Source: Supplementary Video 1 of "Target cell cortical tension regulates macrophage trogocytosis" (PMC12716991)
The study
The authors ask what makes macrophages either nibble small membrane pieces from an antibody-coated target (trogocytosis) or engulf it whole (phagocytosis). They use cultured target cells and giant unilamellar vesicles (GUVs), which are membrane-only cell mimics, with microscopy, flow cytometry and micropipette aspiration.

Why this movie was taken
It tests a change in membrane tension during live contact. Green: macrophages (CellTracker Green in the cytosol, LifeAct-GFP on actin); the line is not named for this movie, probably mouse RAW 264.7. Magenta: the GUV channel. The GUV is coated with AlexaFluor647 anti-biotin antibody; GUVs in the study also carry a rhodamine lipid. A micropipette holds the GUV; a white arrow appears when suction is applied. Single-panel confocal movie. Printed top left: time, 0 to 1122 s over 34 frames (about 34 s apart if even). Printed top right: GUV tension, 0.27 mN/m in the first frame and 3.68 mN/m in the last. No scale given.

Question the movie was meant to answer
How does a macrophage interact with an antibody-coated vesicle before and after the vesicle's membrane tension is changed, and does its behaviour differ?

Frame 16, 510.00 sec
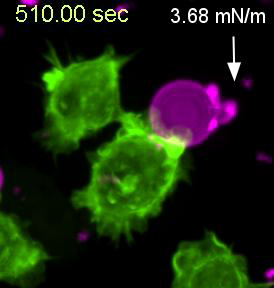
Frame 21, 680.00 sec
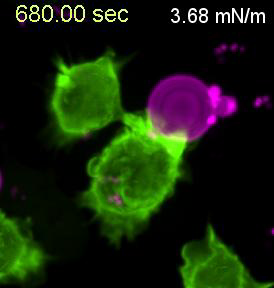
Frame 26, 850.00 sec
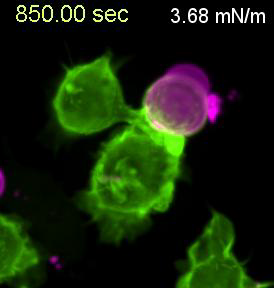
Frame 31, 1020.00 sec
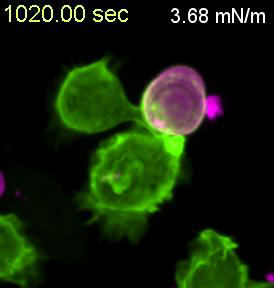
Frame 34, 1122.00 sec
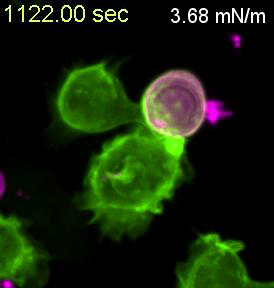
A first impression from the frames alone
The aspirated projection vanishes in mid-engulfment, so the tension may no longer be the printed value. Frames: the projection present from 510 s is still there at 782 s and gone at 816 s, while the printed tension stays at 3.68 mN/m. Known: aspiration tension is calculated from suction and the geometry of a held vesicle, so loss of the tongue breaks that link. Inference: the macrophages either pulled membrane out of the pipette, which would show force above the holding suction, or the GUV slipped free and relaxed. Either way, coverage from about half to near-complete may occur at an unknown tension, suggesting high tension might be needed only to start the cup.

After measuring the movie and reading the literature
Vesicle loses its suction hold before engulfment ends
In one movie, the piece of vesicle held in the suction pipette disappears within one 34-second interval when the macrophages cover about half of the vesicle's outline, so the later part of engulfment happens at a tension that the movie does not show, although the printed value stays at 3.68 mN/m.

What cannot be tested comes first. There is no brightfield image, pressure log or tension reading, so why the vesicle lost its hold, and its tension afterwards, are inference. Everything below is one vesicle in one movie.

A macrophage nibbles a slack antibody-coated vesicle; when suction tenses it, the macrophage builds a cup and engulfs it. Video 1 is the paper's main live example, so it matters whether tension stayed at the printed value to the end.

The held tongue is seen in 9 of 9 frames from 510 to 782 s and 0 of 10 from 816 s on. Its tip does not creep back beforehand. Neighbouring cells have not moved and brightness is unchanged. The vesicle shifts upward, later recedes from the old mouth position, and becomes two-lobed at the actin rim: outline deviation in a clean sector is 0.23-0.36 px in the nine high-tension frames and 0.86-1.20 px at 816-850 s. Rim cover is 47% at 782 s and 53% at 816 s, then reaches 100%; 58-75% of the rim-cover gain follows the loss, depending on threshold and on which side of the interval one counts. By overlap area the range is 25-84%.

The printed tension rests on suction, pipette radius and vesicle radius, so without a tongue it no longer reports this vesicle. Slack is expected from the returned membrane. Against that, the vesicle was just as round at 0.27 mN/m, so shape is no tension gauge; the cup may tense a free vesicle; and the low-suction phase also shows no tongue, so the vesicle might have stayed seated for a while.

Pulling out against full suction is unlikely: about 22-31 nN needed, against about 3 nN net pull and 10 nN squeeze measured on beads. Slip, withdrawal or lowered suction is simpler.

The paper half-shows this: the last cartoon of Fig. 3d has the pipette off the vesicle, still labelled 3.68 mN/m. The text, legend and readable review pages do not discuss it.

The cup starts to grow while the tongue is held, so the paper's claim about the switch is untouched. What this movie cannot show is that completion happened at 3.68 mN/m. Of the 2 other aspiration movies, neither repeats the event: Video 2 keeps its projection and is not engulfed, and Video 3 is released early with no measurable tongue. Squeezing of soft targets and sudden completion are known for gel beads; only the timing here is new.

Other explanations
The first four are exclusive with the best reading (0.65) and sum with it to 1.
1. Macrophages pull the tongue out against full suction: 0.12. For: loss comes as cover passes about half, with two macrophages attached. Against: holding force about 22-31 nN versus about 3 nN net pull and about 10 nN rim squeeze by RAW cells on gel beads (a different target); no gradual retreat over 136 s. One 34 s step could hide a fast pull.
2. Tongue membrane torn off and the GUV resealing: 0.10. For: clump remains, and a thread points along the old pipette axis at 1122 s. Against: no bright remnant beyond x=224 before that.
3. Tongue still in the pipette but out of the imaged planes: 0.08. For: the GUV shifts as the tongue goes; no brightfield. Against: frames look like z-projections (rings, inference), the mouth clump stays visible, the GUV edge recedes.
4. GUV still seated at the mouth under lowered suction: 0.05. For: no tongue is visible in the 0.27 mN/m phase of the same movie. Against: the edge recedes later and Fig. 3d draws the pipette away.
Separate question, tension stays near the printed value because the cup tenses the GUV: 0.25. For: rim constriction; projected area falls from 3935 px at 816 s to 3473 px at 1122 s, so volume loss or re-tensing is possible. Against: slack expected at first.

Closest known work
Nearest: PMC12716991 (source, opened), same event, release drawn but not discussed. PMC11838726 (its preprint, opened passages): same account, no release mentioned in them. Nearest independent: PMC8585483 (Vorselen 2021, opened passages): RAW cells squeeze soft IgG beads into dumbbells, and popping can suddenly release a bead or complete engulfment; same constriction, but elastic beads and no set tension. PMC12873970 (Sadhukhan 2026 preprint, opened passages): biting, pushing or engulfment by target tension; tension varied between vesicles, not mid-cup in the passages read. PMC13061334 (search abstract only, not opened): model of cup dynamics with membrane tension. What is left as new: only the timing, that in this one movie the hold is lost at about half cover and most rim cover is gained afterwards.

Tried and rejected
Drift, intensity step and saturation rejected. Out-of-plane loss not excluded. My first shape claim rested on whole-outline deviations contaminated by nodules; a check repeats it in a clean sector at two thresholds. There the rise holds, but the low-tension phase is equally round, so shape is dropped as a tension measure; debris touching the sector spoils frames 3 and 14, and frame 32 at the higher threshold. The 55% overlap share after 816 s is threshold-dependent (25-72%) and replaced by rim cover. Video 3 as a positive control failed. Clump areas in a check picked up passing debris. The spheroid lines in a check are not used. A check opened an unrelated paper. Searches 19, 20 and 28 returned no study of a phagocyte taking a vesicle off a pipette.

